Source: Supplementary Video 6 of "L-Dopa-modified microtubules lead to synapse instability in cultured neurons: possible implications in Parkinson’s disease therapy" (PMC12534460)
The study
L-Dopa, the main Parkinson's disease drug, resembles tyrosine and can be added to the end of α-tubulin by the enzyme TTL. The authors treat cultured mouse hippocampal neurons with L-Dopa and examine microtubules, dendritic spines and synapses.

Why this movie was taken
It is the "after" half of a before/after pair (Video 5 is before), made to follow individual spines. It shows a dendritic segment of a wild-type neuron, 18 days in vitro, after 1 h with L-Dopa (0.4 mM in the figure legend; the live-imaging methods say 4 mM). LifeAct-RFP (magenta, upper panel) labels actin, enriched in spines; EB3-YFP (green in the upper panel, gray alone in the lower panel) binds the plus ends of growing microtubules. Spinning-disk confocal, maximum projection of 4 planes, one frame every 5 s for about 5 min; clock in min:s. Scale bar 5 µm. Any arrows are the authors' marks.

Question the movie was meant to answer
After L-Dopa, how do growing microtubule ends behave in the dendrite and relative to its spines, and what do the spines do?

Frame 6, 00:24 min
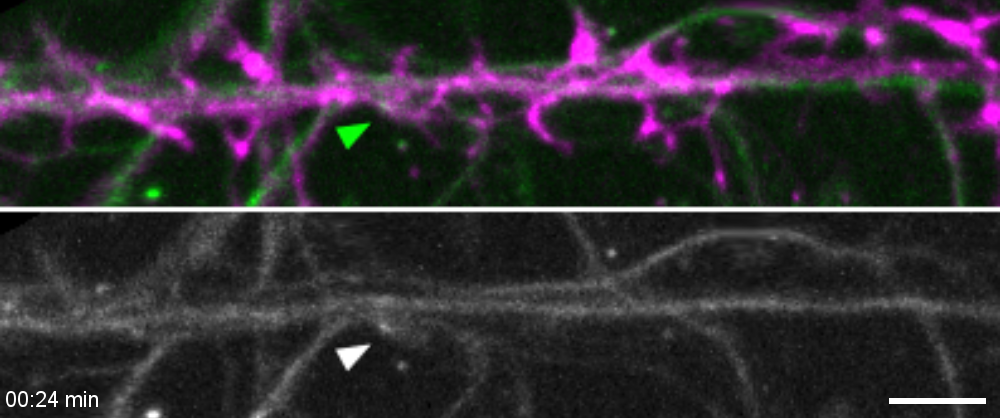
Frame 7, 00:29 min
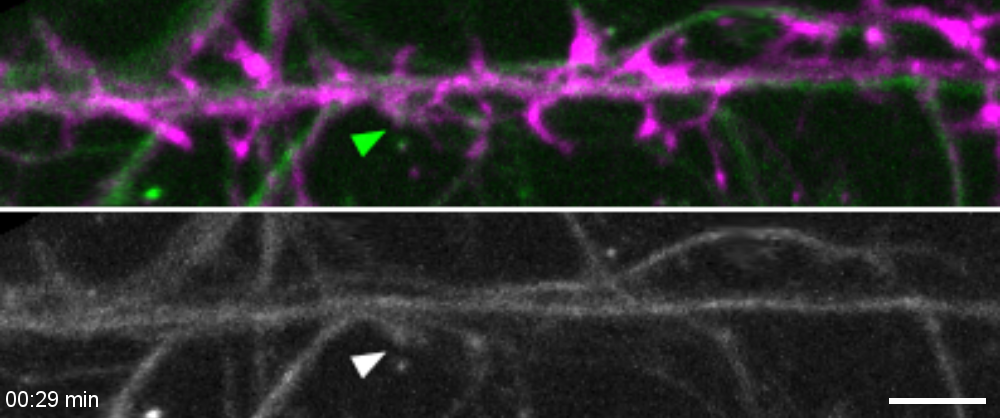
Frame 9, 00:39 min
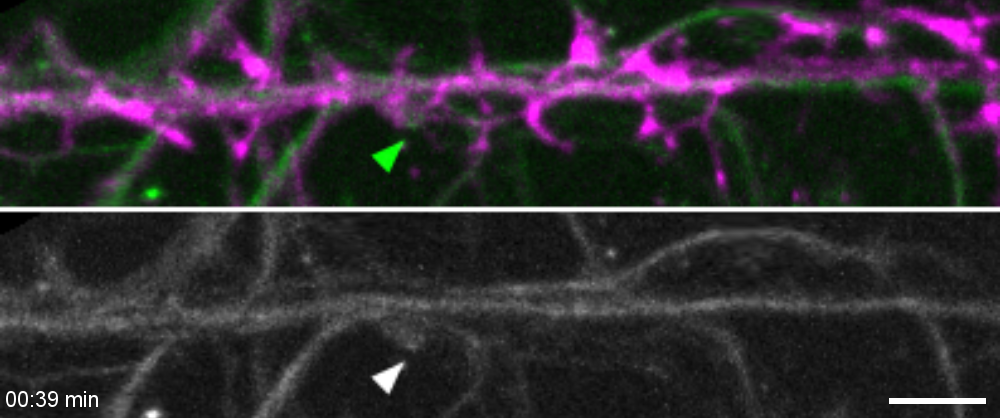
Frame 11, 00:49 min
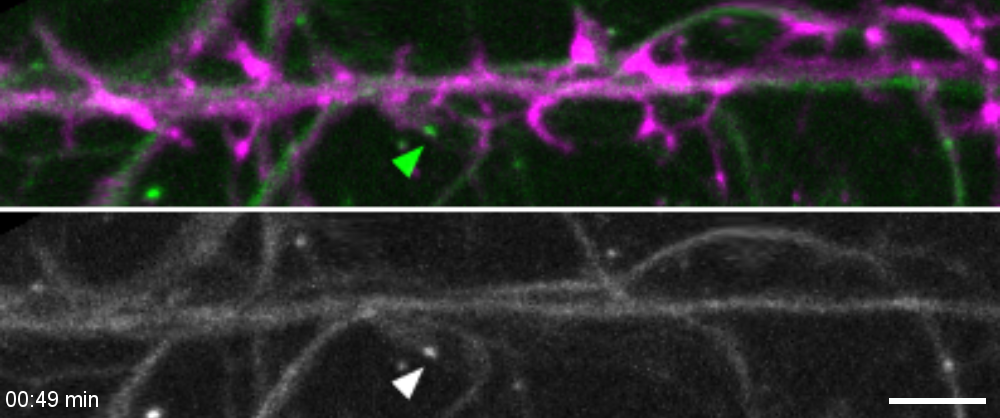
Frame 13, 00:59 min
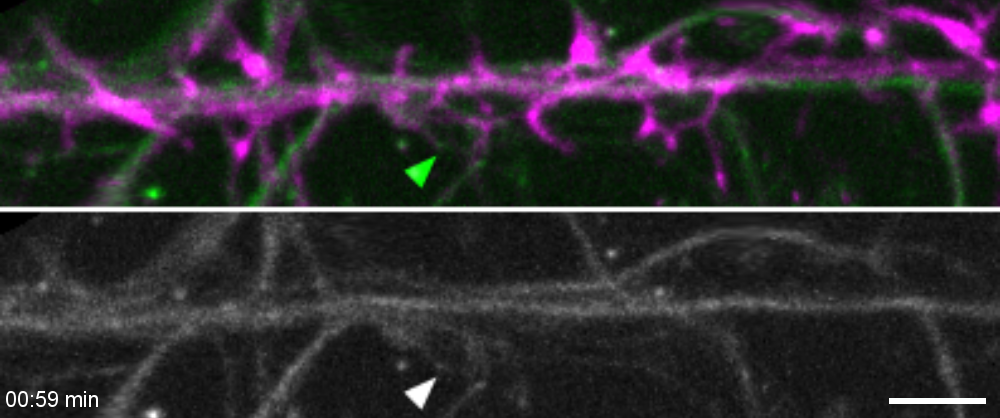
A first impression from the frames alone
One protrusion receives about six probable microtubule visits on nearly one path, one end seemingly following another, then none. Seen: EB3 signals form at the base and advance outward at about 00:24-01:03, 01:38-01:43, 02:02-02:12, 02:27-02:42, 02:52-03:01 and 03:06-03:26, at roughly 0.1-0.2 µm/s. At 03:01-03:06 a second end appears behind the leading one. A further end reaches the mouth at 03:56 and fades by 04:00, and no clear entry follows. Known: spine invasion in hippocampal neurons is normally rare per spine and brief. Inference: a persistent guide microtubule, rescue of the same microtubule, or local capture could produce successive visits. The compartment is probably branch-like or filopodial, because comets already travel this site in the before movie, so the entry itself need not be caused by L-Dopa.

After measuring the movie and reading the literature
Microtubules repeatedly entering one thin dendrite branch
In one neuron after L-Dopa, growing microtubule tips ran outward about six times along one thin side-process; tips already ran along much the same route before the drug, so this looks more like a process that carries microtubules than a spine being revisited.

What cannot be settled comes first. There is no lattice label, no z information and no postsynaptic marker, so whether this is a spine, a branch or a crossing neurite, and why tips return, are untested.

Seen: in one authors-marked protrusion, six of seven EB3 episodes run in between frames 6 and 43; a seventh stops at the mouth at frames 48-49. Speeds are 0.07-0.20 µm/s. A second end appears behind the first at frames 38-39. Two of six clearly reach the thin distal part. Drift and repeated frames are excluded. The count is threshold-dependent: automatic linking gives six tracks at z>5, but at z>6 only three touch the proximal part.

Video 5 shows the site before L-Dopa. A process at least 6-7 µm long carries 9-11 linked outward tracks. In the stretch that is still present afterwards there were four to five tracks before and six after at lower thresholds, or four and three at z>6. This single pair therefore gives no sign that L-Dopa created the traffic, though it cannot exclude a small change. The route overlap is good for 12 hand-picked spots (0.25 µm RMS) but loose when every detection in the box is used (0.8-0.9 µm; 12-15 of 24 within 0.5 µm), so 'the same process' is an inference.

The rate is over a hundred times the published mean for spines. One marked site in each of Videos 1, 3 and 4 showed no train in sampled frames, and one in Video 2 had two episodes. I favour a microtubule-carrying process, either a branch or an adhering neurite. No comet was followed in from the lower-left neurite, which mildly favours a branch.

Guidance, rescue and capture are not needed. Arrival times fit chance, and so may the final silence (P 0.06-0.18), while detections elsewhere fall too. A single regrowing microtubule could explain some visits.

One contrast is worth noting for this pair only: shaft detections drop from 273 to 9 while off-shaft detections stay at 347 and 340. Video 2, also treated, keeps an active shaft, so this is not a general drug effect.

Fig. 4h contains the beaded path without comment; Supplementary Fig. 5 reports speed and length only. The nearest paper opened already counts multiple invasions of a spine. What is left is one example, useful mainly as a caution against reading this site as typical spine invasion.

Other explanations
(1) Crossing or adhering neurite (about 35%, a subset of the best explanation). For: other thin neurites stay active while the shaft is silent. Against: no comet could be followed from the lower-left neurite over the apex, and LifeAct is continuous with the shaft edge. 3D data needed. (2) One microtubule repeatedly shrinking and regrowing (about 25%, compatible with some visits). For: similar start points. Against: two ends at frames 38-39. Needs lattice label. (3) Local capture of shaft ends into a true spine (about 10%). Against: visit rate, pre-existing process. Not testable here. (4) L-Dopa raised entry at this site (about 8%). For: proximal tracks 6 after against 4-5 before at lower thresholds. Against: 3 against 4 at z>6, and one pair cannot test a drug effect. (5) Noise, drift or duplicates as the whole explanation (below 2%): excluded by checks. (6) Late silence as a switch: not supported (P 0.06-0.18); detections over the field also fall from 201 to 132 between first and last quarter.

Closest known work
Nearest: PMC9337816 (opened, passages), a tubulin tyrosination study with a similar EB3 spine-invasion assay. It defines invasion lifetime as total EB3 time in a spine 'including comet lifetimes of multiple invasions', and suggests not all spines have the same chance of being targeted. Same: repeated entry is an accepted event. Left as new: only this individual example, a train of six in one L-Dopa-treated process with traffic on the route beforehand. PMC3214068 (opened, passages): 0.44 rising to 0.76 invasions/spine/h after NMDA receptor activation; much rarer. PMC10977028 (opened, passages): in 10 min EB3 entered 22% of filopodia and 15% of headed spines; shows filopodia take microtubules. PMC5411814 (opened, passages): entering microtubules carry kinesin cargo. Hu 2008 and Jaworski 2009 not opened.

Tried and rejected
Lower-left neurite as source: no continuous tracks in either movie. Regular spacing and switch-like silence: not distinguishable from chance. Blur as cause of shaft silence: width 0.67 µm after, 0.77 before. Shaft count by threshold, before and after: z>5 344/31, z>6 273/9, z>7 212/4; a coarser brightness mask gives 253/40. Registration checked three ways: bead (-12.4,-10.1), global (-12.7,-11.2), local (-15.6,-7.4) px in x,y; they disagree by up to about 4 px in one axis. Fixed grey-level detection was noise-dominated. Shaft counts in Videos 1, 3 and 4 are unusable because saturated shafts were masked.

